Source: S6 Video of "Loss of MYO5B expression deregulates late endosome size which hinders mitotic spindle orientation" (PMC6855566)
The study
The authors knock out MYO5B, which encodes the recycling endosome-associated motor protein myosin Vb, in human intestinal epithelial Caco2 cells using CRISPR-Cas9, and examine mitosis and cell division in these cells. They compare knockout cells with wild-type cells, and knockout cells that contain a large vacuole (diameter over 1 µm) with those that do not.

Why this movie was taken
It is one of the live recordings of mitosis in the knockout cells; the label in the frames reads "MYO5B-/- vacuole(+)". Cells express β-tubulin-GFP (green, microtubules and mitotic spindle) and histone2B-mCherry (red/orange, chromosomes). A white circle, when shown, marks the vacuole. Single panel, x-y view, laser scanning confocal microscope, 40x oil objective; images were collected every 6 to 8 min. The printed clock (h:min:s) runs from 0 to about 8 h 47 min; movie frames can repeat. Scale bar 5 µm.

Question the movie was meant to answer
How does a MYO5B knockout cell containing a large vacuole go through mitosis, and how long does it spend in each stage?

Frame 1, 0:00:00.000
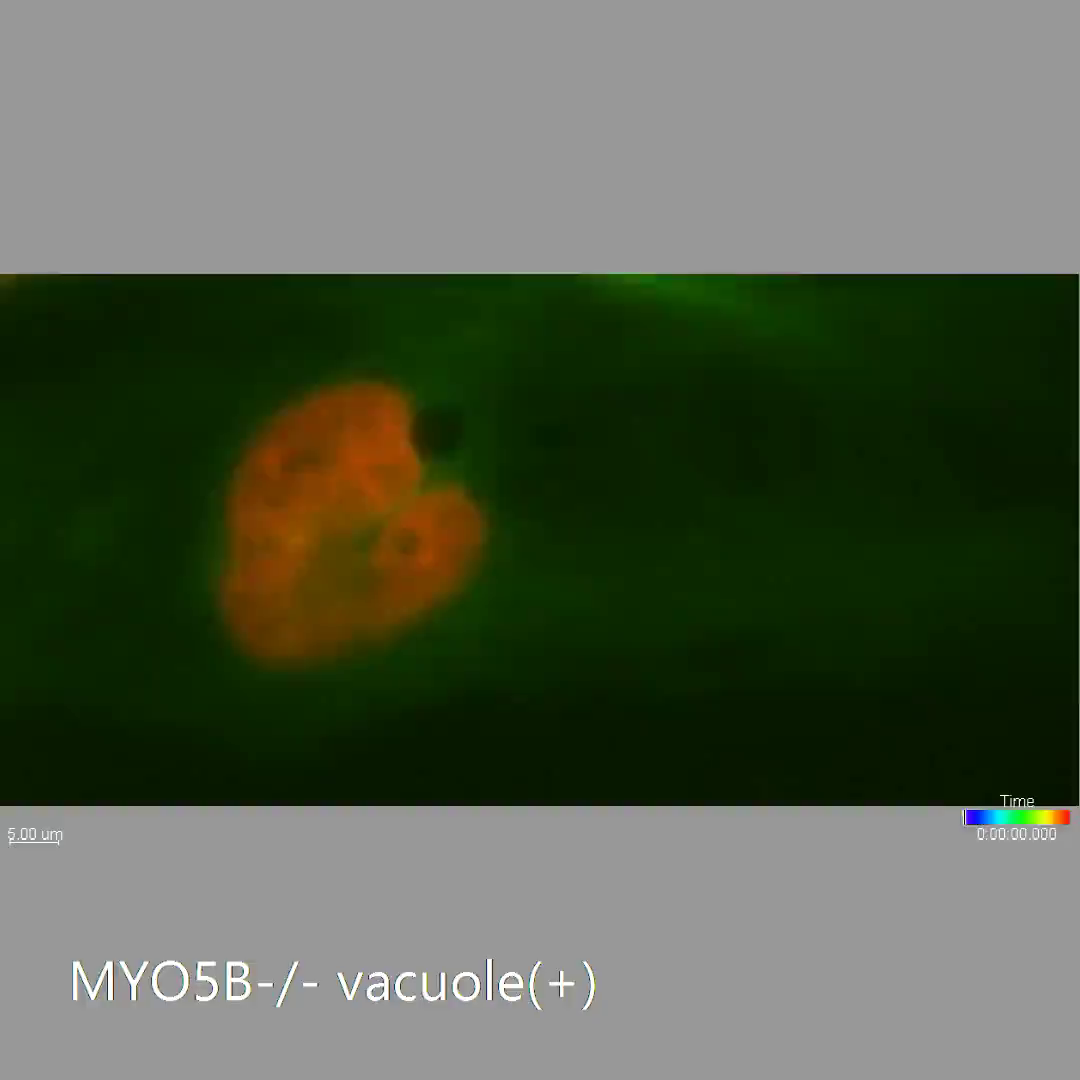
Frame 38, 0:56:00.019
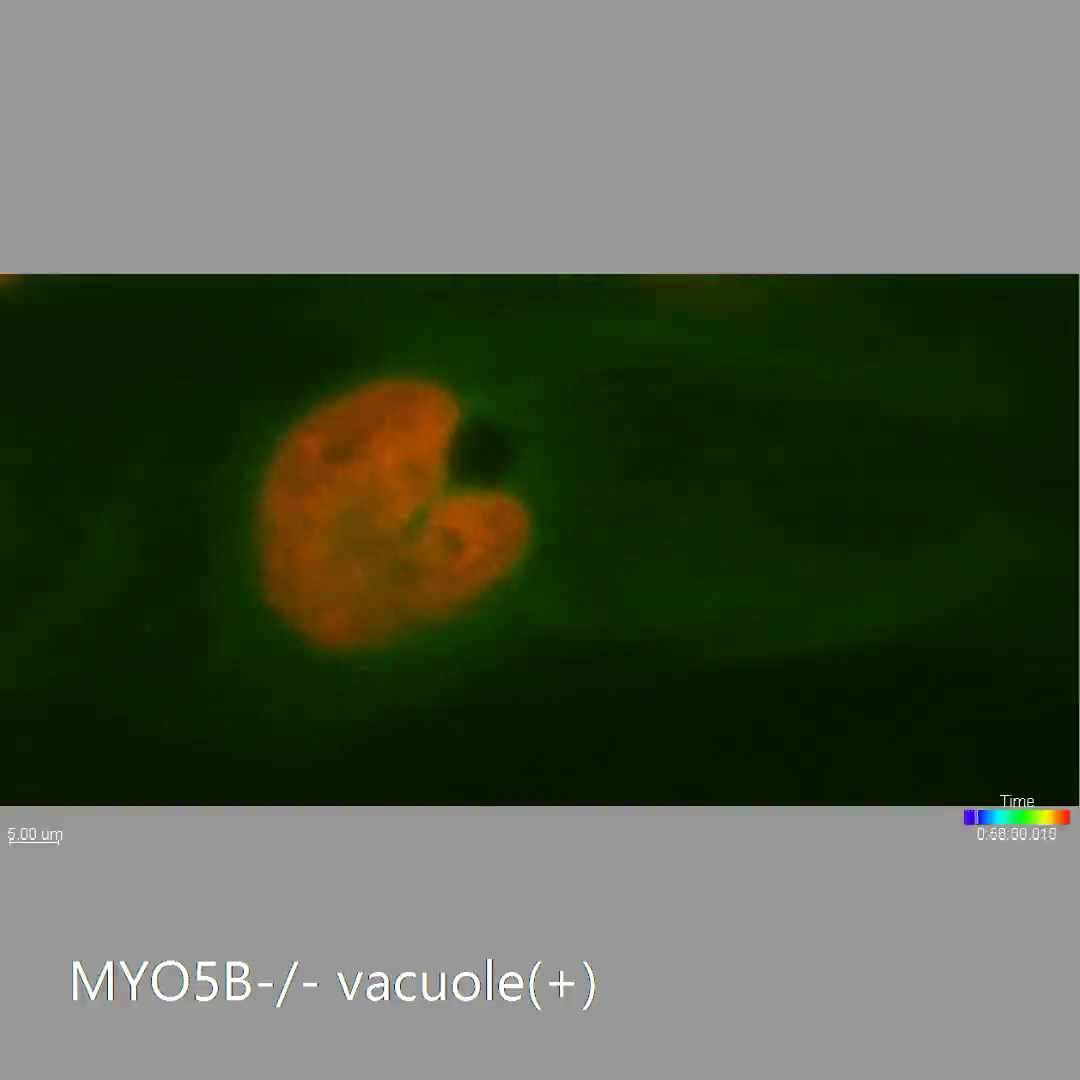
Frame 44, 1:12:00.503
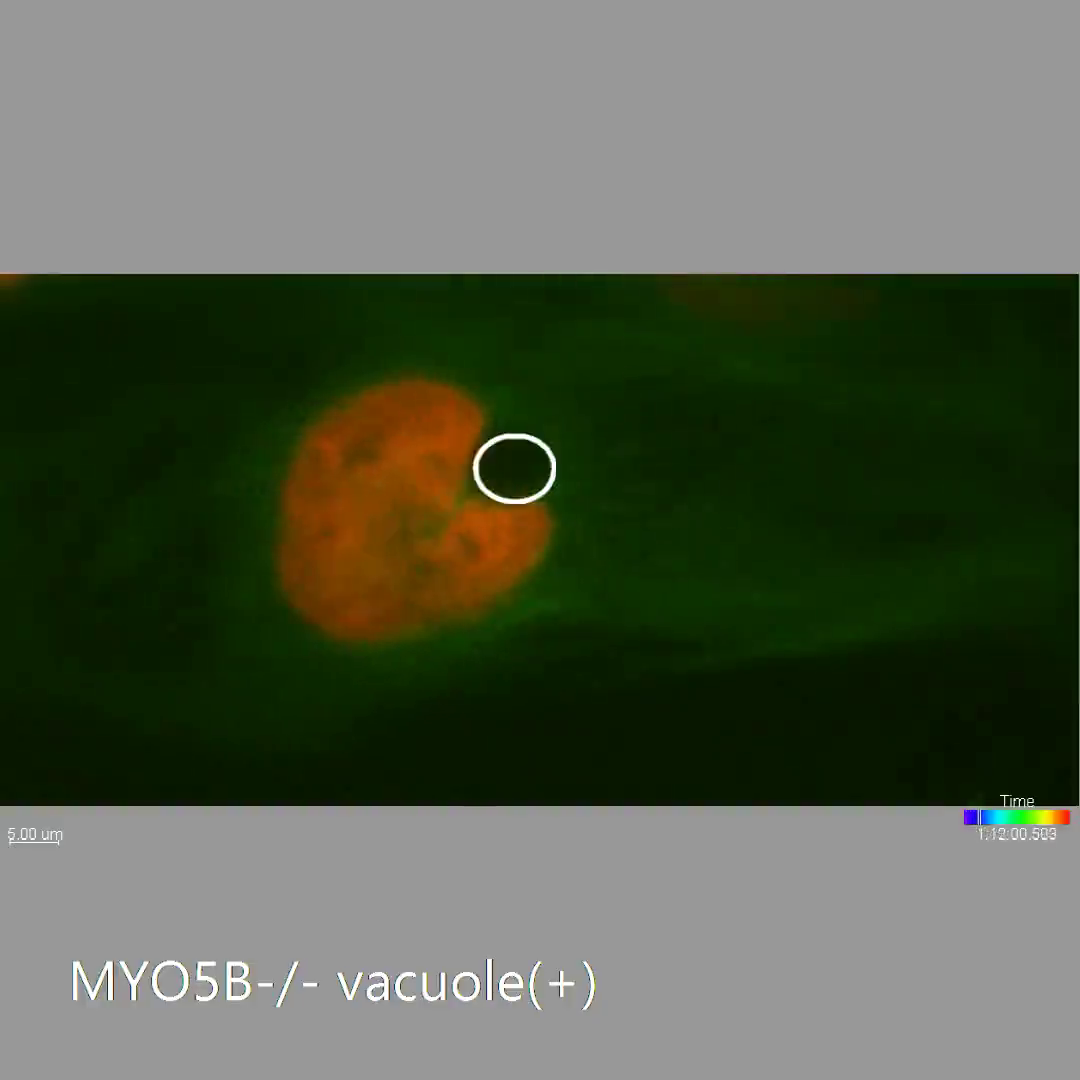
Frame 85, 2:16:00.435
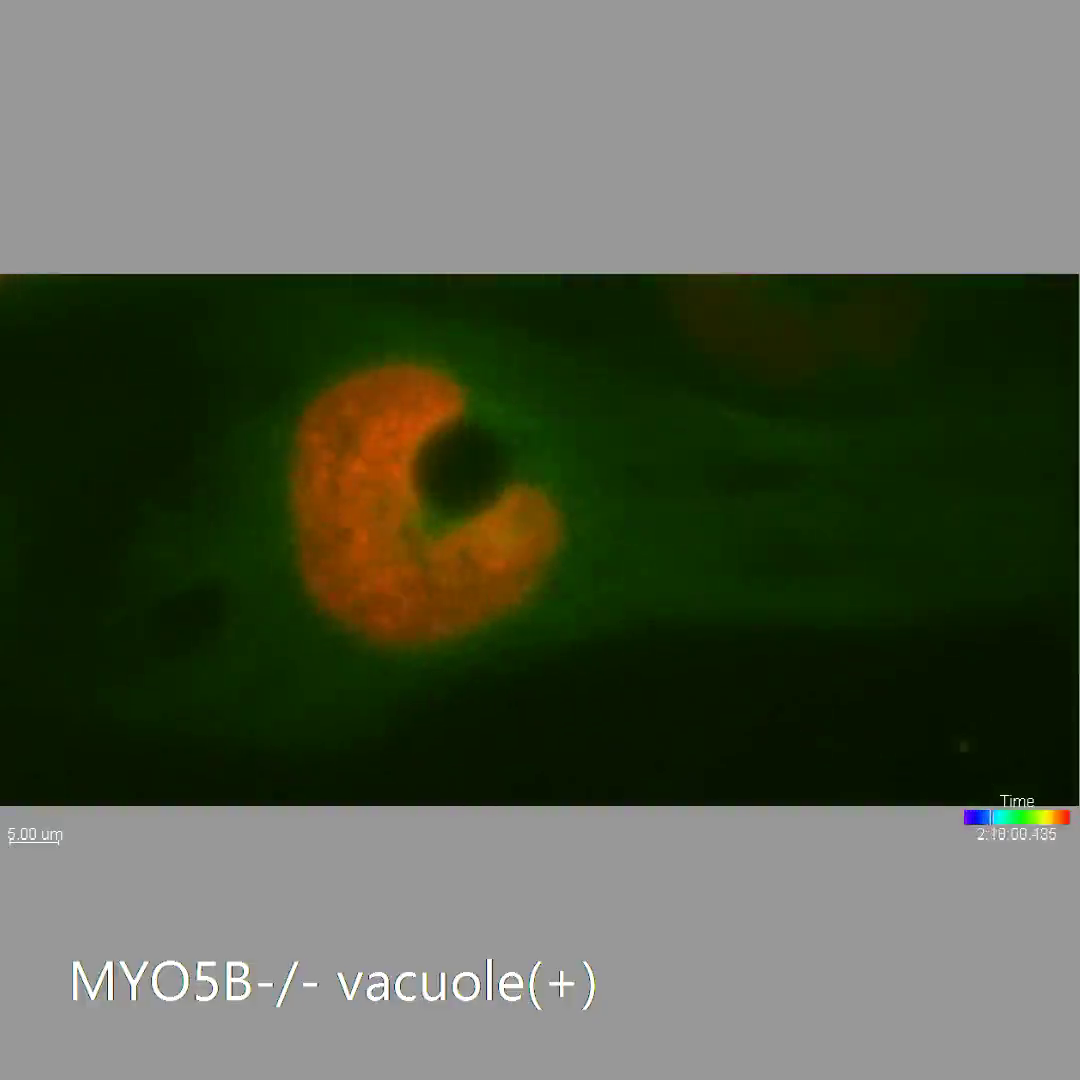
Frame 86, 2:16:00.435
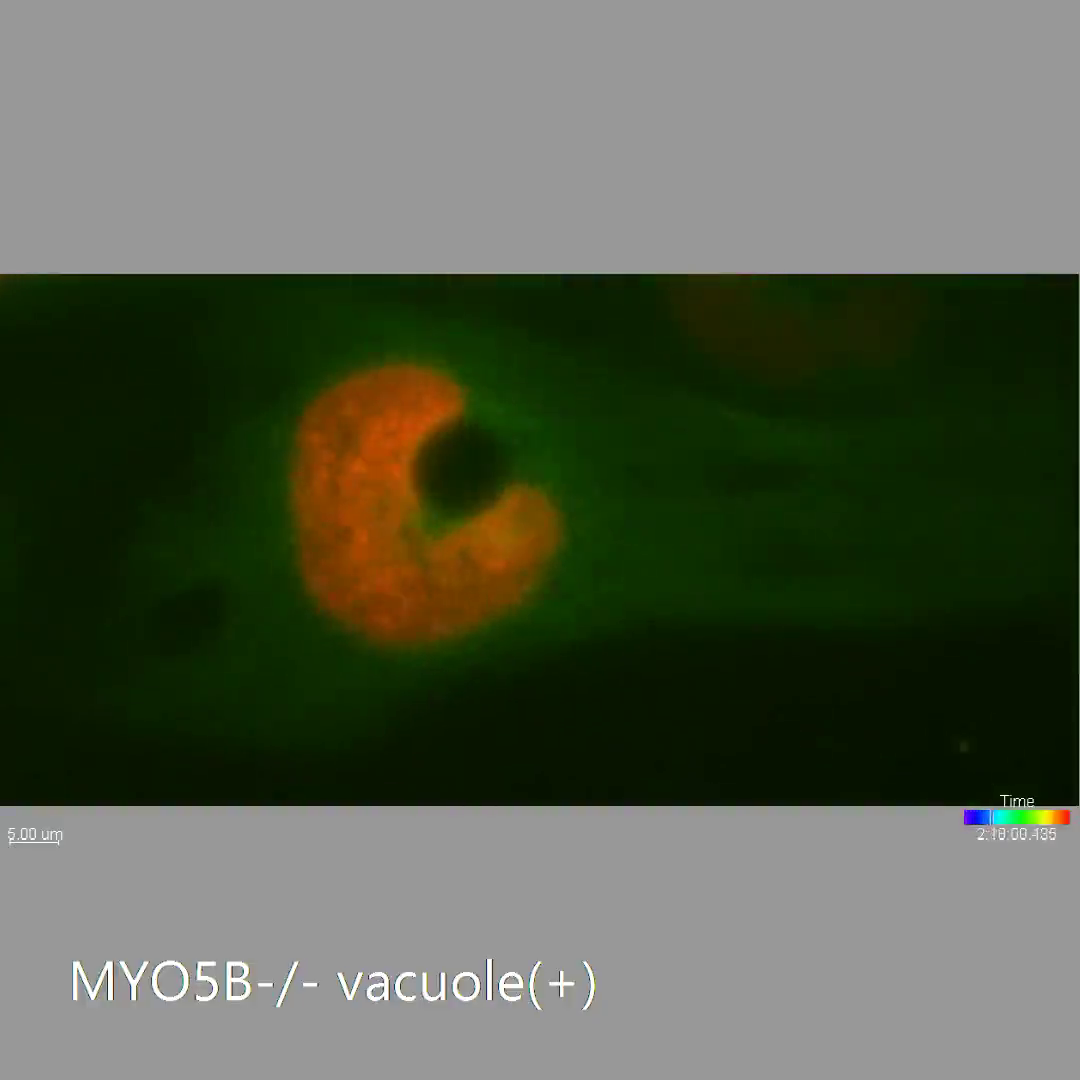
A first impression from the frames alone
Vacuole sits where the spindle microtubules first gather, so it may grow from a pericentrosomal compartment and trap the centrosomes. Frames: the vacuole lies at the mouth of a nuclear slit that already exists at 0:00, and when the spindle starts, bright β-tubulin first appears in that same notch, squeezed between vacuole and chromosomes, with two foci about 11 µm apart by 2:32. Established: Rab11 recycling endosomes often cluster around the centrosome, and the centrosome often lies in a nuclear indentation. Inference: the large vacuole may not be randomly placed. It may derive from the recycling compartment at the centrosome, so it would predictably end up between the separating poles and interfere with spindle assembly because of where it forms rather than only how large it is.

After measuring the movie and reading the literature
Vacuole lies beside the newly forming spindle
In one of three filmed cells that lack myosin Vb and carry a vacuole, the vacuole sits in the dent of the nucleus where the spindle starts; in another the spindle starts on the far side of the nucleus, and the paper's staining of other cells shows mostly late-endosome and not recycling-endosome markers on such vacuoles.

What could not be tested comes first. The idea needs a centrosome marker before mitosis, an endosome marker on the filmed vacuole, and a comparison with random placement. None is available in these movies, so why the vacuole sits where it does remains inferred.

What is seen. In this one cell the vacuole lies at the mouth of a nuclear slit from the first frame. Over two hours it doubles in width, from about 34 to 72 pixels, and the slit opens into a crescent. Before mitosis no centrosome can be seen in the slit: once histone bleed-through is removed, its tubulin is within the range of nearby cytoplasm. At 2:16 there is a hint of excess at the slit tip; one time point later there is a strong signal, about four times cytoplasm, between vacuole and chromosomes. At 2:32 two foci lie 113 pixels apart, about 11 µm if the printed bar is right. The reader's description stands.

No lasting trap. The vacuole lies beside the pole-pole line, touches it only near frame 112, and by frame 142 is past one end of a bipolar spindle.

Other cells. Only 1 of 3 vacuole-bearing cells shows first tubulin at the vacuole. In S5 the first focus is 321 pixels away, across the nucleus, although the second is nearer at 159 pixels, and the centrosomes may have moved apart before they became visible. In S4 the foci overlie the nucleus; its vacuole is faint and was judged by eye. A wild-type cell with no marked vacuole also shows a chromosome crescent with tubulin in its hollow, so the shape does not require a vacuole.

Origin. In the paper's fixed cells about 70% of vacuoles carry Rab7 or LAMP1 and about 5% or fewer carry Rab11 or transferrin receptor. Late-endosome markers persist after nocodazole. A recycling origin is poorly supported, though precursors were not examined and this vacuole was not stained. Against chance, the same figure shows vacuoles in nuclear dents, wrapped in microtubules, so a bias towards the cell centre remains possible.

Novelty. S4B Fig prints this cell as the metaphase-arrest example. The paper plots pole-to-vacuole distance, proposes physical hindrance and suggests that position relative to the pole matters. Left over is a description from three cells.

Verdict. The picture is real; the proposed cause is not supported. I favour chance overlap (about 65%) over late-endosome bias (25%) and recycling origin (5%).

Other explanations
1. The reader's model: vacuole derives from the Rab11 compartment at the centrosome and traps the centrosomes. FOR: juxtaposition in 1 of 3 vacuole(+) cells. AGAINST: Rab11/TfR largely absent from vacuoles; S5 far-side focus; no lasting trap in S6. A precursor stage before the mature vacuole was not examined. About 5%.
2. Late-endosomal vacuole drawn towards a centrosomal nuclear dent: biased placement without recycling origin. FOR: S7 Fig; Rab7-dynein transport (abstracts). AGAINST: S5, S4. Not excluded. About 25%.
3. The vacuole shapes or hinders the spindle mechanically wherever it lies. FOR: crescent and tubulin moulded round it; the paper's hindrance proposal. AGAINST: the crescent form also occurs in wild type, and the spindle becomes bipolar with the vacuole displaced. Concerns consequence, so is compatible with any placement; untested here.
4. Artefact (bleed-through, compression, saturation, projection). Rejected for the mitotic signal, about 4 times cytoplasm after subtraction; it does explain the apparent interphase bright point in the slit. About 5% for the rest.

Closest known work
Nearest, opened: PMC6855566 (source): same cell, late-endosome identity, vacuole-pole distance in metaphase, hindrance. Left as new: only the description that tubulin first gathers next to the vacuole in 1 of 3 cells, and that in S5 it does not.
PMC7290758 (opened, passages only): Golgi leaves and rejoins the separated centrosomes around mitotic entry; different organelle.
Abstracts only: PMC2850381 (dynein at nuclear pores tethers centrosomes to the nucleus in G2), PMC10791920 and PMC7262599 (centrosome positioning on the prophase nucleus), PMC8938454 (dynein-dependent lysosome size and position), PMC8933627 (Rab11 endosomes at centrosomes in pre-abscission). None concerns a vacuole at the starting spindle.

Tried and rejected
Interphase aster in the slit: the bright point in raw green is histone bleed-through plus ordinary cytoplasm. Automatic tubulin maxima for frames 2-87 mostly hit cytoplasm or, at frames 47-72, the drawn circle, and were not used. Automatic S4 vacuole positions drifted off the vacuole, so its distances and angles (133°, 177°) are discarded and S4 is judged by eye. Vacuole positions for frames 127-152 of S6 came from a second, coarser tracker with an assumed radius of 25 px. Random-placement test not run: three cells are too few. Searches in checks found no vacuole-centrosome placement test, but match only titles and abstracts.

